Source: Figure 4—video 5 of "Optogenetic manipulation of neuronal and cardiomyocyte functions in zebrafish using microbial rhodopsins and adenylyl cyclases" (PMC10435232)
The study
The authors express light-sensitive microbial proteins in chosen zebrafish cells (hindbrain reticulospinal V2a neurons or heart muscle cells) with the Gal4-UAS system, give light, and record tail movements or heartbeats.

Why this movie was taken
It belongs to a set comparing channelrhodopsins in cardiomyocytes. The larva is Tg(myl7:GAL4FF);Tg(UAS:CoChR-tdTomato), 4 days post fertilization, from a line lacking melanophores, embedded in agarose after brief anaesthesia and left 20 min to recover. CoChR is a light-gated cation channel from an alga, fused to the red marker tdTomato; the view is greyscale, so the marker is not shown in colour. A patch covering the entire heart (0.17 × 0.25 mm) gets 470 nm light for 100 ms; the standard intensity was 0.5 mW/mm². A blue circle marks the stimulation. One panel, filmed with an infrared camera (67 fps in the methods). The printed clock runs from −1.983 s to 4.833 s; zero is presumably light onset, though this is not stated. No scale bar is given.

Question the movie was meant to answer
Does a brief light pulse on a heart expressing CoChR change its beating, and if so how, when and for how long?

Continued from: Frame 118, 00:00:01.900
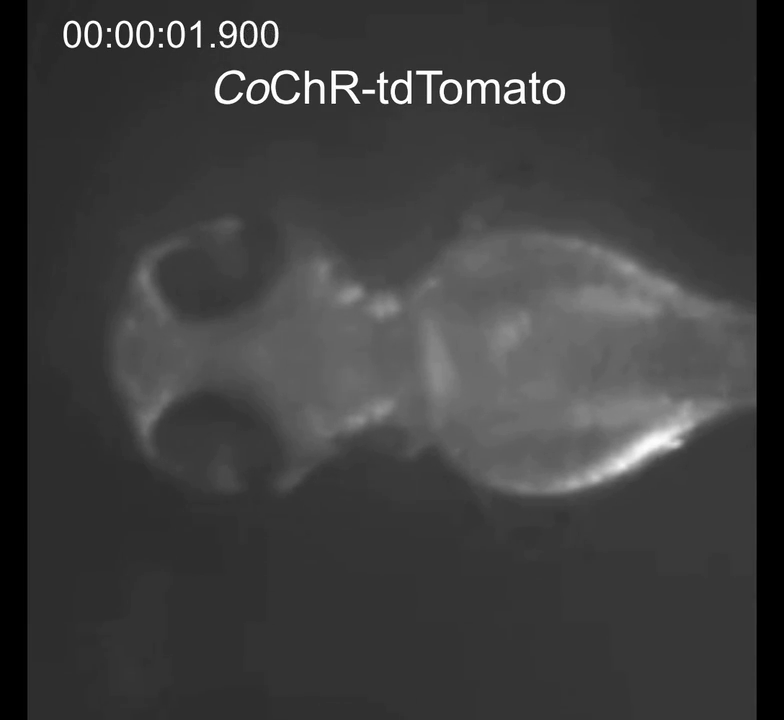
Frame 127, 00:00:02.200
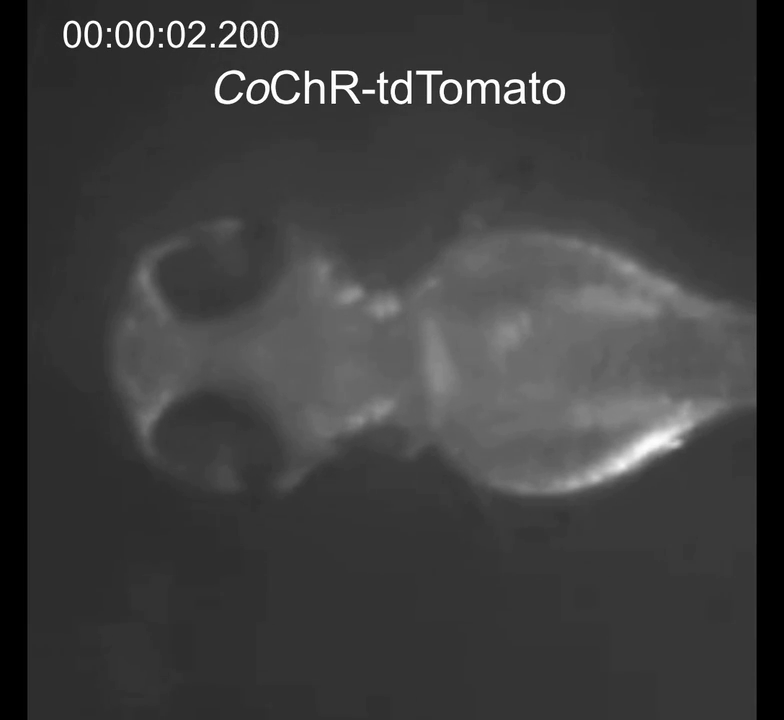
The heart makes one more regular beat in this interval. The front part dims abruptly at about 2.00 s, 300 ms after the last beat, as the rear part brightens, and it has refilled almost fully by 2.200 s. The slight crispness of the pale band at the end is less informative than this exchange of brightness between the two parts ahead of it.

The beat-to-beat spacing remains within the pre-light range two seconds after the pulse, so the pacemaker shows no late slowing and conduction into both chambers continues.

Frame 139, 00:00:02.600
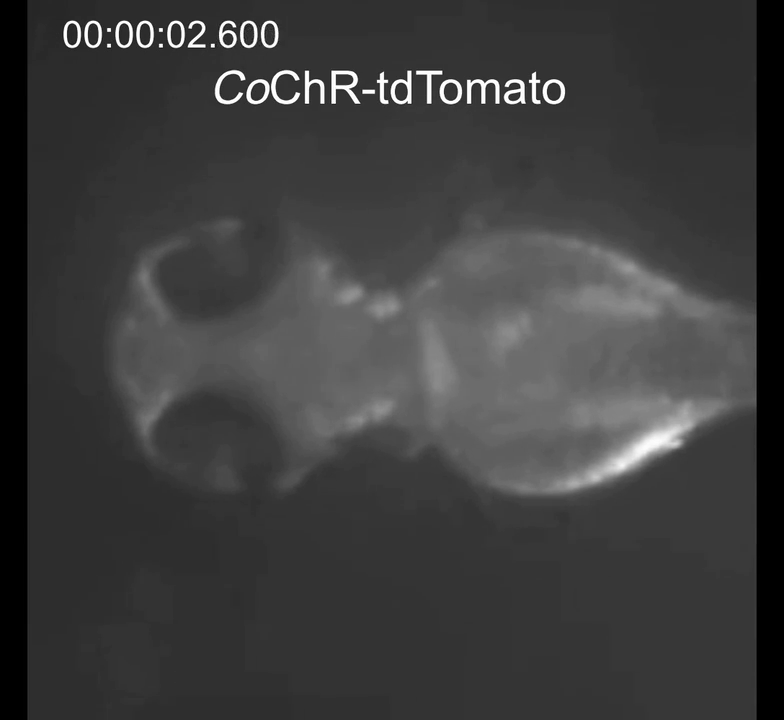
The heart beats twice, at about 2.27 and 2.57 s. After the first of these the front part dims as usual but the rear part brightens less sharply than in neighbouring beats; after the second both changes are full-sized. A slightly different filling of the rear chamber could do this, but one beat is not enough to say so, and the timing is undisturbed.

The intervals, about 270 and 300 ms, are still those of the pre-light heart, so the pacemaker and conduction appear fully recovered. The light has been off for 2.5 s and CoChR should long since have closed.

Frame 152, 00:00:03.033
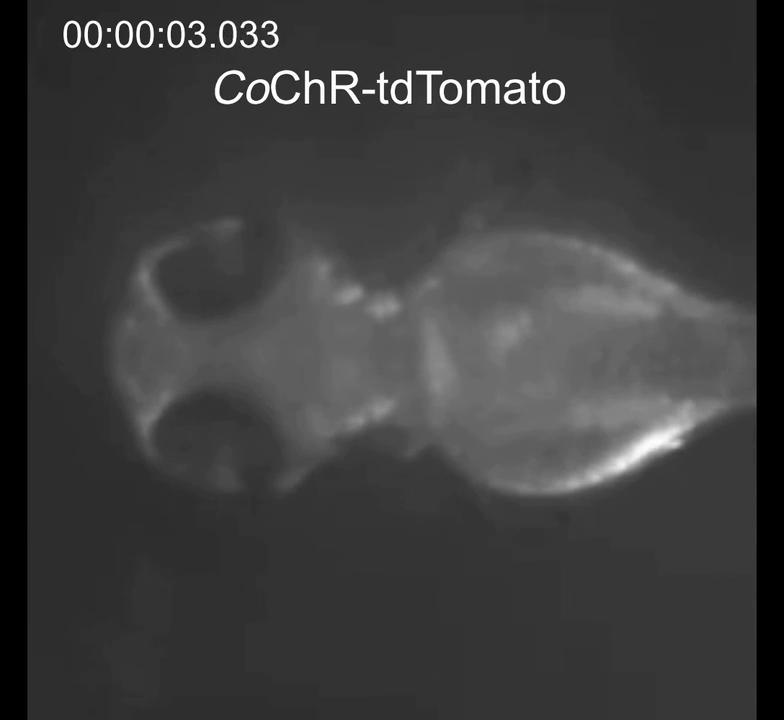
The heart continues its regular beating. The front part is bright near 2.80 s, dims abruptly at about 2.83 s as the rear part brightens, and refills to its brightest of the whole movie by 3.00 to 3.03 s. The strong brightening could mean fuller filling of that chamber before its next contraction, though brightness is not a calibrated volume.

The interval from the previous beat is about 270 ms, so this is the same rhythm carried on since 0.633 s, not a restart. Blood is probably being passed from rear to front chamber in each cycle, which requires the impulse to be crossing the atrioventricular canal, although the delay between chambers is too short to time at this frame rate.

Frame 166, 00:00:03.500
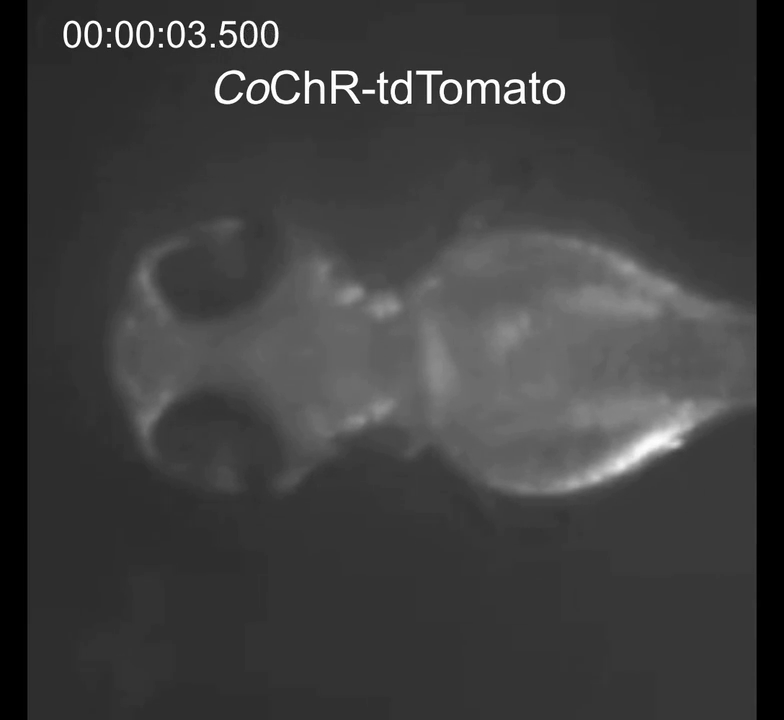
The heart beats at about 3.10 and 3.40 s. Each time the front part dims abruptly while the rear part and the pale band brighten, and the front then refills over the next 200 ms or so. The intervals, about 270 and 300 ms, equal those seen before the light.

The pacemaker cells are therefore reaching threshold regularly and the muscle is conducting and contracting, more than three seconds after the pulse. Because both parts change in every cycle, it is likely that the ventricle follows each atrial beat, but a true one-to-one coupling would need the chambers resolved.

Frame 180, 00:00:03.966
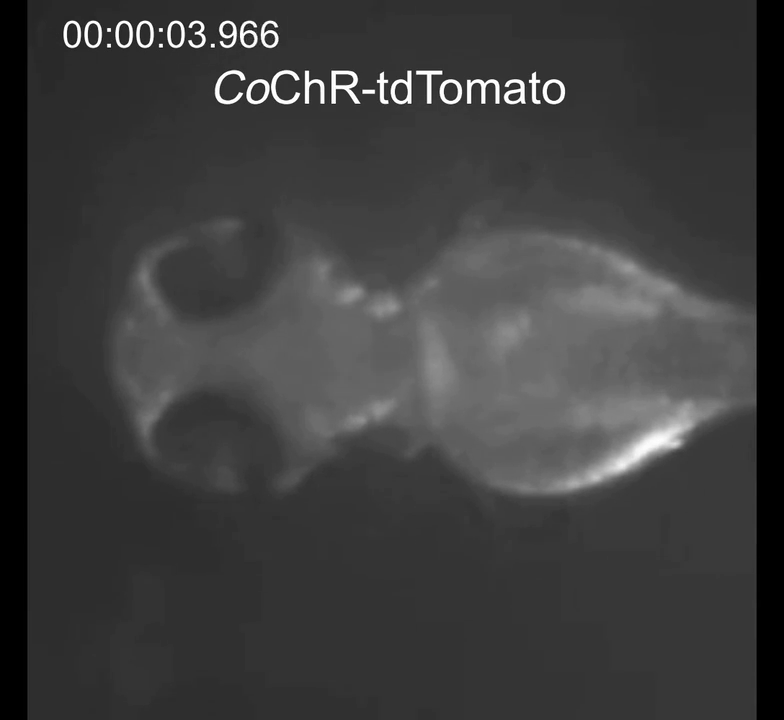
The heart makes two more beats, at about 3.67 and 3.90 s, each seen as a dimming of its front part with brightening of its rear part. The second front change is a little more gradual than most, as could happen if the contraction spread slightly across two frames, but it comes on time, about 230 ms after the first.

The head and yolk hold still, so the rhythm is not body movement. Almost four seconds after light onset the heart beats as regularly as before it, which makes any slow after-effect of the sodium and calcium that entered through CoChR unlikely, or too small to show in beat timing.

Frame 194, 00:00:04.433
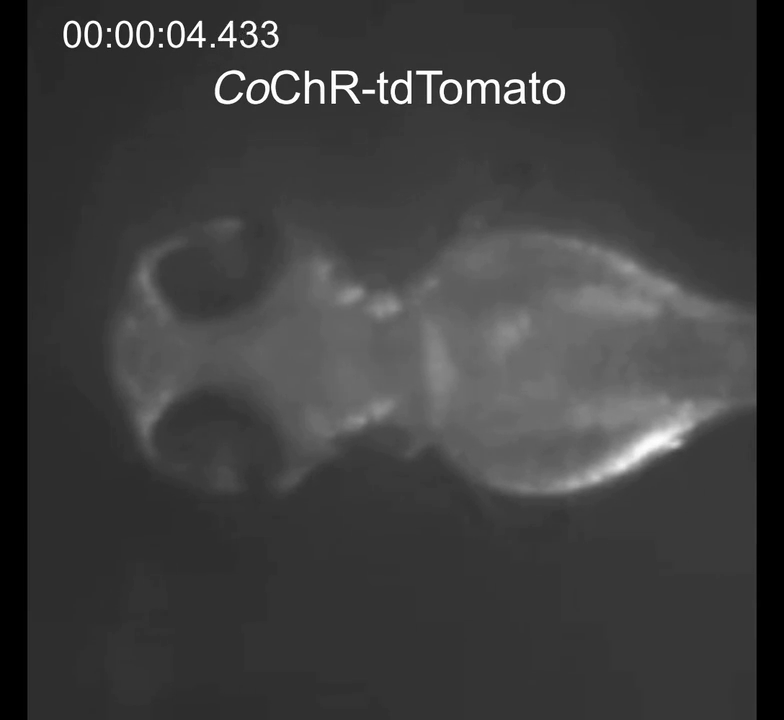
The heart beats once here, at about 4.23 s, and has refilled for the next by 4.433 s. The front part brightens from 4.03 to 4.20 s and then dims as the rear part brightens; the patchy look of the throat tissue during this change is the two parts of the heart in opposite states. The gap since the previous beat is about 330 ms, the longest since the pause but only slightly beyond the pre-light spread.

One long interval among many regular ones is compatible with ordinary variation in pacemaker firing. The size of the front change is like that before the light, so there is no sign that contraction is weakened.

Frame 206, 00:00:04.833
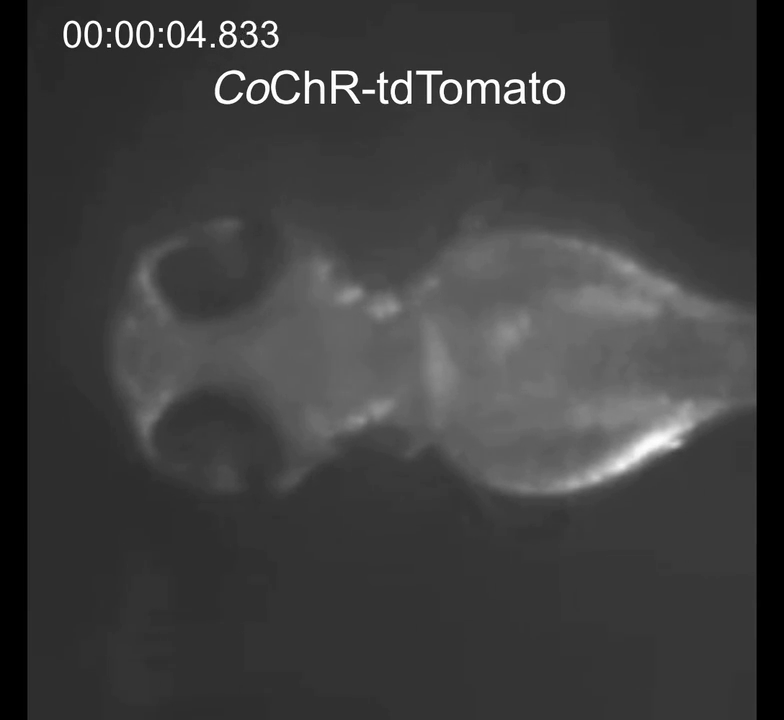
The heart beats twice more, at about 4.47 and 4.77 s, with front and rear parts again changing in opposition, so it ends the movie in its usual rhythm.

Over the whole movie, then, the heart beat about 3.75 times a second before the light, beat once during the pulse, dropped one beat, and resumed at 0.633 s. From there to the end 16 beats came at about 3.6 a second, close to the starting rate. A brief CoChR current has thus interrupted the rhythm for little more than one cycle. The likely causes are muscle left briefly inexcitable, with sodium and calcium channels inactivated, or a pacemaker set back in its cycle; this view cannot choose between them. The larva stays still, so the pulse evoked no visible body movement. Voltage or calcium imaging of each chamber would show where the missing impulse failed.

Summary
The larval heart normally runs on pacemaker cells at the venous end of the atrium, whose impulse crosses the atrium, pauses at the atrioventricular canal and then drives the ventricle. CoChR in the cardiomyocytes should override this sequence by letting cations in and depolarising both chambers together.

Beating is faint in this infrared view but can be timed. Two parts of the midline tissue between head and yolk, probably ventricle in front and atrium behind, change brightness in opposition, and the pale band changes with the rear part. Before the light, seven beats from −1.80 to −0.20 s came every 230 to 300 ms, about 3.75 a second. The light mark was present from 0 to 0.100 s and gone by 0.133 s. One beat came at about 0.067 s, when the next was due. The heart then held nearly still from about 0.37 to 0.57 s and beat again at 0.633 s. From there to the end 16 beats came at about 3.6 a second, with brightness changes as large as before. The larva made no visible body movement.

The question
Yes: a brief pulse interrupts the heartbeat, but only for about one beat. The gap between the beat during the pulse (0.067 s) and the next (0.633 s) was about 570 ms, just over two normal cycles, and no other gap in the movie exceeded about 330 ms. Normal spacing returned with the very next interval. Front and rear parts paused together, so an atrioventricular block alone does not explain it. The beat during the pulse fell on schedule, so it may have been spontaneous or triggered by the light. Muscle left inexcitable by prolonged depolarisation and a pacemaker set back in its cycle would both fit; the movie cannot choose between them. It shows one trial in one larva, and it has no larva without CoChR to exclude an effect of light alone.

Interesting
1. The pause began to show only after the light was off: the missing beat was due at about 0.33 s. In zebrafish motor neurons CoChR closes with a time constant of about 12 to 20 ms (PMC7170653), so a consequence of the current, such as a prolonged action potential, is likelier than channels still open. Confidence is moderate. Voltage imaging of atrium and ventricle would show whether the muscle stays depolarised or the pacemaker is silent.

2. The heart waited with its front part bright and its rear part dim, the state that precedes each normal beat. This suggests relaxed, filled muscle, whereas sustained light on another cation channel, ChrimsonR, made the larval heart smaller (PMC10435233). Confidence is low, because brightness is not chamber volume. Chambers labelled and filmed at higher magnification would test it.

3. The companion movies with CrChR2[T159C] and KnChR also show beating interrupted just after the light and then resuming, so the effect is probably common to depolarising channels. Confidence is moderate for the resemblance and low for any ranking of durations, since each movie shows one trial. Repeated pulses given at different phases of the beat would separate an extra triggered beat from a blocked one.

